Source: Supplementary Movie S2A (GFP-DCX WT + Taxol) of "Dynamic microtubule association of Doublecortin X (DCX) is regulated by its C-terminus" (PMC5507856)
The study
The authors use fluorescence recovery after photobleaching (FRAP) in living cells to study how DCX associates with microtubules, comparing full-length and truncated DCX and several treatments.

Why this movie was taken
It is one of a set of full-length DCX movies (untreated, nocodazole, taxol). COS-1 cells, chosen because they lack endogenous DCX, were transfected with GFP-tagged full-length (wild-type) DCX and given taxol (10 µM, 1 h) to stabilise microtubules. Green is GFP-DCX; microtubules are not labelled separately. Single panel, live confocal imaging at 37 °C. In the protocol, ten prebleach images are taken, a small region containing microtubule structures is bleached (1 s, full laser power), and recovery is recorded every 3 s for 60 s. The file has 60 frames and no printed clock, so its exact frame timing is unsure. No scale bar is visible in the frames supplied; the bleached region is not marked in them.

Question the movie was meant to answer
In a taxol-treated cell, does GFP-DCX fluorescence change in the bleached region over time, and if so how fast and how completely?

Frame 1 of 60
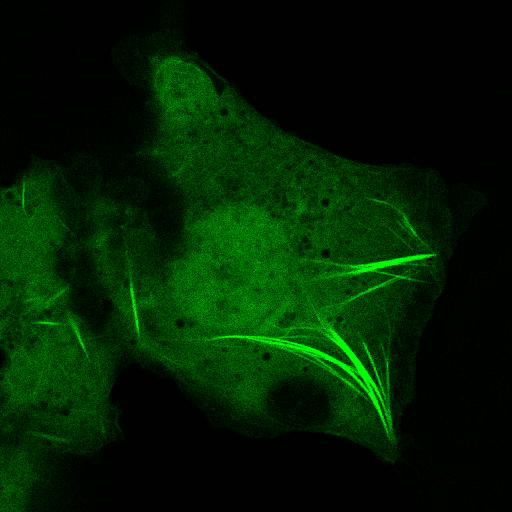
This COS-1 cell holds GFP-DCX in two pools: a soluble pool, seen as haze through the cytoplasm, and a bound pool, concentrated on bright, gently curved bundles. Doublecortin is known to bind the lattice where four tubulin dimers meet, between protofilaments (PMC7726794), and to stabilise it. Because COS-1 cells lack their own DCX, all the DCX here is the introduced, tagged protein. Taxol, which binds β-tubulin inside the lattice, suppresses depolymerisation, so polymer turnover should contribute little to any signal change.

The thickest bundles form two fans, each splaying inward from its own point at the cell margin, with no radial array around a centre. Taxol and abundant DCX together probably favour this bundling; purified wild-type DCX did not bundle microtubules in one study (PMC9122500). Without a tubulin label, the tapered, edge-anchored shape leaves some association with actin stress fibres possible. Small dark spots are probably vesicles that exclude the protein. The broad central brightening has a smooth border and darker, nucleolus-like patches, so some soluble GFP-DCX probably lies within the nucleus.

Bleaching will destroy GFP in a small patch without removing DCX. If bound molecules detach and are replaced from the soluble pool, the patch will refill; if they stay put, it will remain dark. No bundle shows a bleached gap yet, so this appears to be the prebleach state, with ample soluble DCX available for exchange.

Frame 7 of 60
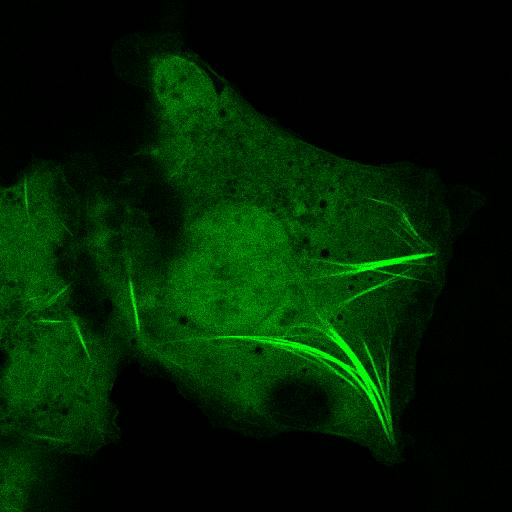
The bleach has now struck, and GFP-DCX is already refilling the zone. Between frames 3 and 4, signal falls by about 12% around the outer part of the upper bundle and the thin strand crossing beneath it, near the margin, while the rest of the cell stays level. The loss is deepest at the centre and fades outward without a sharp edge, so soluble DCX probably began mixing with unbleached protein before the first image. The bundles' signal above their local haze also drops, by about 9%, and the thin strand loses more, so bound DCX was bleached too. The brightest shaft is near saturation, which hides part of the loss.

About half of the zone's lost signal returns by frame 5 and nearly four-fifths by frame 7; the bundles themselves regain slightly more. Because taxol keeps the polymer in place, new tubulin is an unlikely source. Bleached DCX probably leaves the lattice and intact molecules replace it, although sliding along the bundle could contribute.

Vesicle-like bodies move further between frames 3 and 4 than in neighbouring steps, and the one beneath the long bundle shifts about its own width toward it, so a longer pause probably surrounds the bleach.

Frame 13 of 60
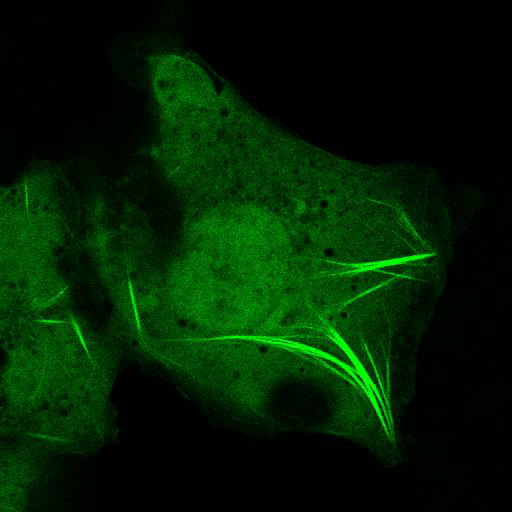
GFP-DCX finishes most of its return to the bleached zone. The upper bundle and the strand beneath it, measured above their local haze, regain their prebleach signal by about frame 9 and hold it to frame 13, while the zone as a whole sits near 98%. The bound pool is therefore not refilling more slowly than the haze around it, as expected if DCX leaves and rejoins the taxol-stabilised lattice quickly and delivery through the cytoplasm is at least as limiting as unbinding. Few of the bleached molecules can have stayed locked in place.

Several vesicle-like bodies between the nucleus and the bundles creep a short way toward the margin together while the bundle tips stay fixed. That shared direction suggests slow cytoplasmic flow or slight cell flattening more than independent motor-driven runs. The long bundle's inner tail can be followed farther toward the neighbouring cell, and the nuclear signal steps up by about 3% at frame 13. Changes in both places at once suggest a small focus change rather than DCX moving between bundles.

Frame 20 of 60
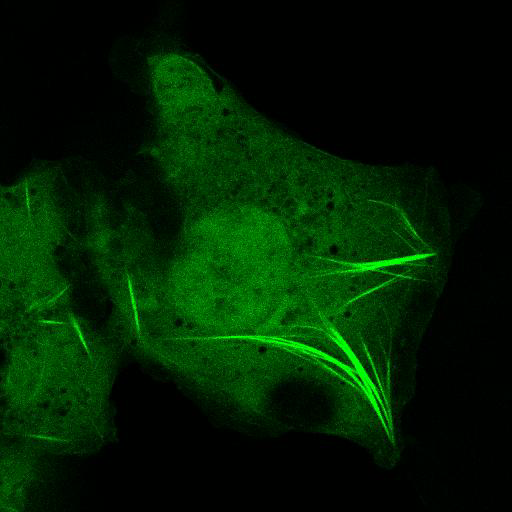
The bleached zone levels off at about 99 to 100% of its starting signal by frame 20, so recovery is essentially complete. Taxol has not trapped a large immobile share of GFP-DCX: stable polymer and rapidly exchanging DCX coexist on the same bundles. The shafts keep their curvature and their anchorage at the margin, which argues against regrown microtubules as the source of the returning signal. A separate off-rate still can't be read, because diffusion of soluble DCX into the zone and rebinding act over the same few frames.

The inner tail of the long bundle can now be followed farther inward, more likely through a small focus change than growth.

The vesicle-like bodies keep shifting. Several on the bundle side of the nucleus creep farther toward the margin, but one on the opposite side drifts the other way, and the one beneath the long bundle barely moves. This weakens the earlier suggestion of a single cytoplasmic flow; slight cell flattening, local flow or independent motion remain possible.

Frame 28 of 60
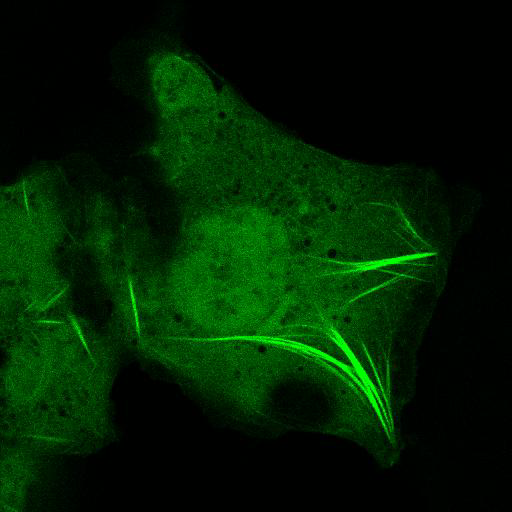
The refilled bundles hold steady to frame 28: signal in the bleached zone stays within about 2% of its prebleach level, so DCX exchange has settled back to a steady state in which loss and replacement balance. The thick bundles keep their marginal anchorage and curvature, as expected for taxol-stabilised polymer.

The soluble haze over the nucleus changes by only about 1%, and the cell as a whole is no dimmer than at the start, so routine imaging bleaches little GFP-DCX. The thin strand crossing beneath the upper bundle does lose contrast, by roughly a tenth. Unlike the bleach, this loss is gradual and spares the bundle above it; a slight focal or height change is likely, although slow loss of DCX or of a few microtubules from that strand isn't excluded.

Vesicle-like bodies keep making small, mixed moves: a dark one beside the nucleus becomes distinct, while the large one near the upper bundle edges slightly toward it. This still looks like local jostling rather than one directed flow.

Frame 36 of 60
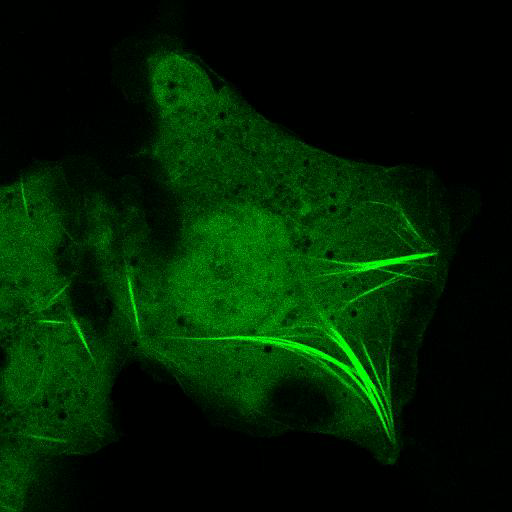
The recovered GFP-DCX pool remains on its bundles through frame 36, with the bleached zone still close to its prebleach signal and no second loss. The shafts keep their anchorage and curvature, so molecules are being exchanged on a lattice that itself stays in place. The thin strand beneath the upper bundle has lost about a fifth of its contrast compared with frame 20, while its neighbour has not; a small tilt or focal shift is more likely than selective release of DCX, but the frames can't settle it.

The vesicle-like bodies now behave differently from one another. The one beneath the long bundle creeps along it toward the margin by somewhat less than its own width, one between the bundles moves outward and then stalls, and the large one by the upper bundle barely moves. That supports independent motion over a single flow; motor transport, local flow and passive jostling all remain possible. Several others become distinct, including in the upper lobe, probably entering the focal plane rather than forming.

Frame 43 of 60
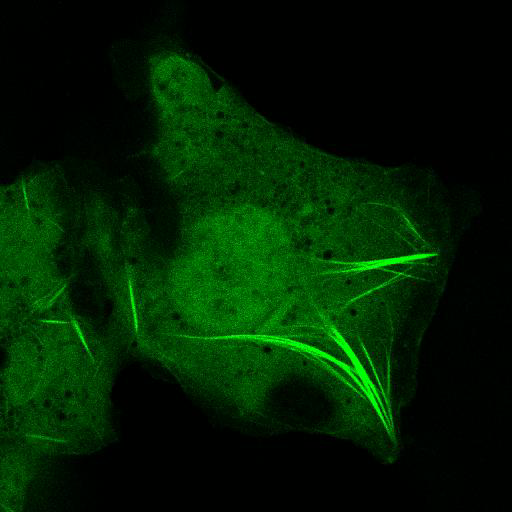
The bound GFP-DCX pool persists on the taxol-treated bundles through frame 43. The bleached zone stays at its prebleach level long after refilling, so nothing suggests that the bleach damaged the polymer or its ability to bind DCX. The thick shafts keep their curvature and marginal anchorage, and the thin strand beneath the upper bundle stays weaker than at the start without falling much further.

The vesicle-like body beneath the long bundle, which had been creeping toward the margin, now stays put. Its pause weakens the case for a sustained motor-driven run, though motors can pause and a local obstacle could also hold it. One body at the inner end of the splayed bundle fades from view, probably leaving the focal plane. The cytoplasm therefore remains mobile around a nearly stationary bundle network.

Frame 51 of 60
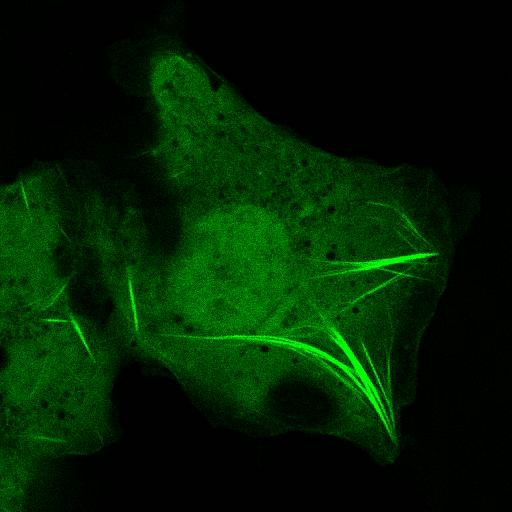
The system did not visibly change its DCX distribution to frame 51. The refilled zone around the upper bundle keeps its signal, and the thick bundles keep their curvature and marginal position. The bound pool is therefore at steady state: DCX continues to be available from the haze, while the taxol-treated lattice beneath it neither shortens nor regrows enough to see.

The inner ends of the bundles vary from frame to frame but show no lasting advance or retreat, so there is no sign of microtubule growth or new DCX loading. A second vesicle-like body beside the nucleus and one near the upper bundle become more distinct, probably by entering the focal plane. The body beneath the long bundle stays near the same place and others barely move, so no sustained transport is evident here.

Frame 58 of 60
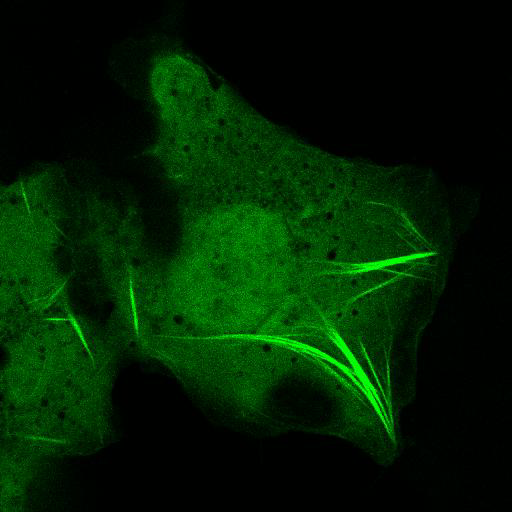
The bound GFP-DCX pool stays intact through frame 58, and the zone that was bleached can no longer be told from its surroundings. A stable signal this long after refilling fits DCX molecules turning over on a lattice that taxol keeps in place. The thick bundles hold their curvature and marginal position; the strand crossing beneath the upper bundle remains weaker than early in the movie, perhaps because it lies slightly out of focus.

One of two vesicle-like bodies beside the nucleus fades, probably leaving focus. One above the upper bundle moves toward it by most of its own width, the clearest vesicle shift of this interval near the bundles, while the body beneath the long bundle stays stalled. Unequal moves like these fit local jostling, though brief motor-driven steps aren't excluded.

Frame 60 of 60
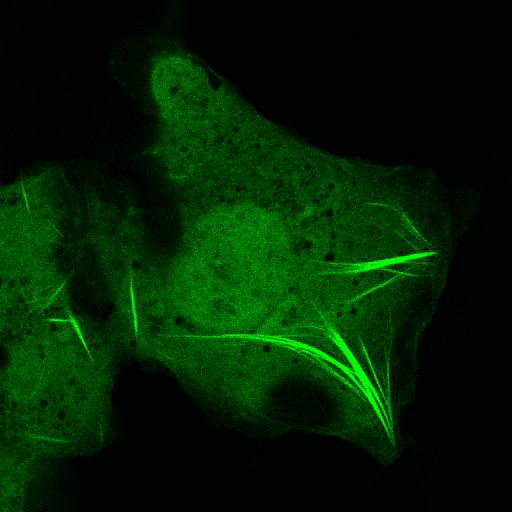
The GFP-DCX bundles finish filled and anchored at the margin, with the bleached zone at or slightly above its prebleach signal relative to the rest of the cell. The loss made between frames 3 and 4 was therefore temporary, and no sizeable immobile share of DCX remains dark. Most of it returned within about four images, while the polymer itself stayed put under taxol, so exchange of DCX, not turnover of microtubules, is the likeliest source of the new signal. How much of that speed is unbinding and how much is diffusion through the haze stays open.

Between frames 58 and 60 the system hardly changes: the nuclear haze and its nucleolus-like patches vary only within frame-to-frame scatter, and the shafts hold. The large body near the upper bundle and the one beneath the long bundle barely move.

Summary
This COS-1 cell divides its GFP-DCX between a soluble pool in the cytoplasm, probably also in the nucleus, and a bound pool on thick bundles. Frames 1 to 3 are prebleach. Between frames 3 and 4 a bleach dims a broad zone near the margin, around the upper bundle and the thin strand crossing beneath it; the rest of the cell stays level. The zone refills within a few frames and keeps its signal to frame 60. The bundles hold their curvature and anchorage throughout, as expected if taxol keeps the lattice from disassembling, although tubulin is not labelled. The long bundle's inner tail becomes easier to follow by frame 20 and stays so, and the thin strand loses roughly a fifth of its contrast after about frame 25; both could be slight focal or height shifts. Vesicle-like bodies make short moves in mixed directions. Overall signal does not fall, so imaging itself bleached little. Frame timing is uncertain, so I give frame numbers only.

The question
Yes: GFP-DCX falls and then recovers, quickly and almost completely. Signal in the zone drops by about 12% at frame 4, regains about half of that loss by frame 5 and nearly four-fifths by frame 7, and levels off at 99 to 100% by frame 20. A single exponential gives a half-time of about 1.6 frames and recovery of about 96% of the loss. Bundle signal above the local haze drops about 9%, and is back by about frame 9, so the bound pool is exchanging and any immobile share is small. The same dip at frame 4 appears in the untreated cell, the nocodazole-treated cell and the taxol-treated cell with truncated DCX, which confirms that it is the bleach. The nocodazole-treated cell, with no visible bundles, also refills, so diffusion of soluble DCX contributes, and the recovery time is not a pure off-rate. The dip is shallow, the brightest shaft is near saturation, the first post-bleach image may follow a pause, and zone sizes differ between cells, so I do not rank treatments by speed. Many cells, known timing and a marked bleached region would be needed.

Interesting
1. The bundles refill no more slowly than the haze around them. Binding may be brief enough for delivery by diffusion to set the pace, or bleached molecules may slide along the lattice. I am moderately confident of fast exchange, less of the cause. Varying the bleach size and imaging single molecules would separate these.

2. GFP-DCX haze fills a smooth-bordered, nucleus-like region with darker, nucleolus-like patches. DCX may enter the nucleus, as reported in glioma cells (PMC7017634), or this may partly be cytoplasm above and below it. I am moderately confident of entry. A DNA stain, z-sections and a GFP-only control would test it.

3. The main bundles taper to points at the cell margin, with no clear radial array. They could be non-centrosomal microtubule bundles captured near adhesions, or DCX lying along actin fibres. The arrangement is clear but its cause is not. Labelling tubulin, actin and paxillin, then depolymerising actin, would separate these.

4. The vesicle-like body beneath the long bundle moves about its own width toward it between frames 3 and 4, then stays beside it to frame 60 with only small shifts. It may be tethered or blocked by the bundle; chance is quite possible with one body, so confidence is low. Tracking many bodies with endosome or lysosome markers, with and without DCX or motor inhibition, would test this.

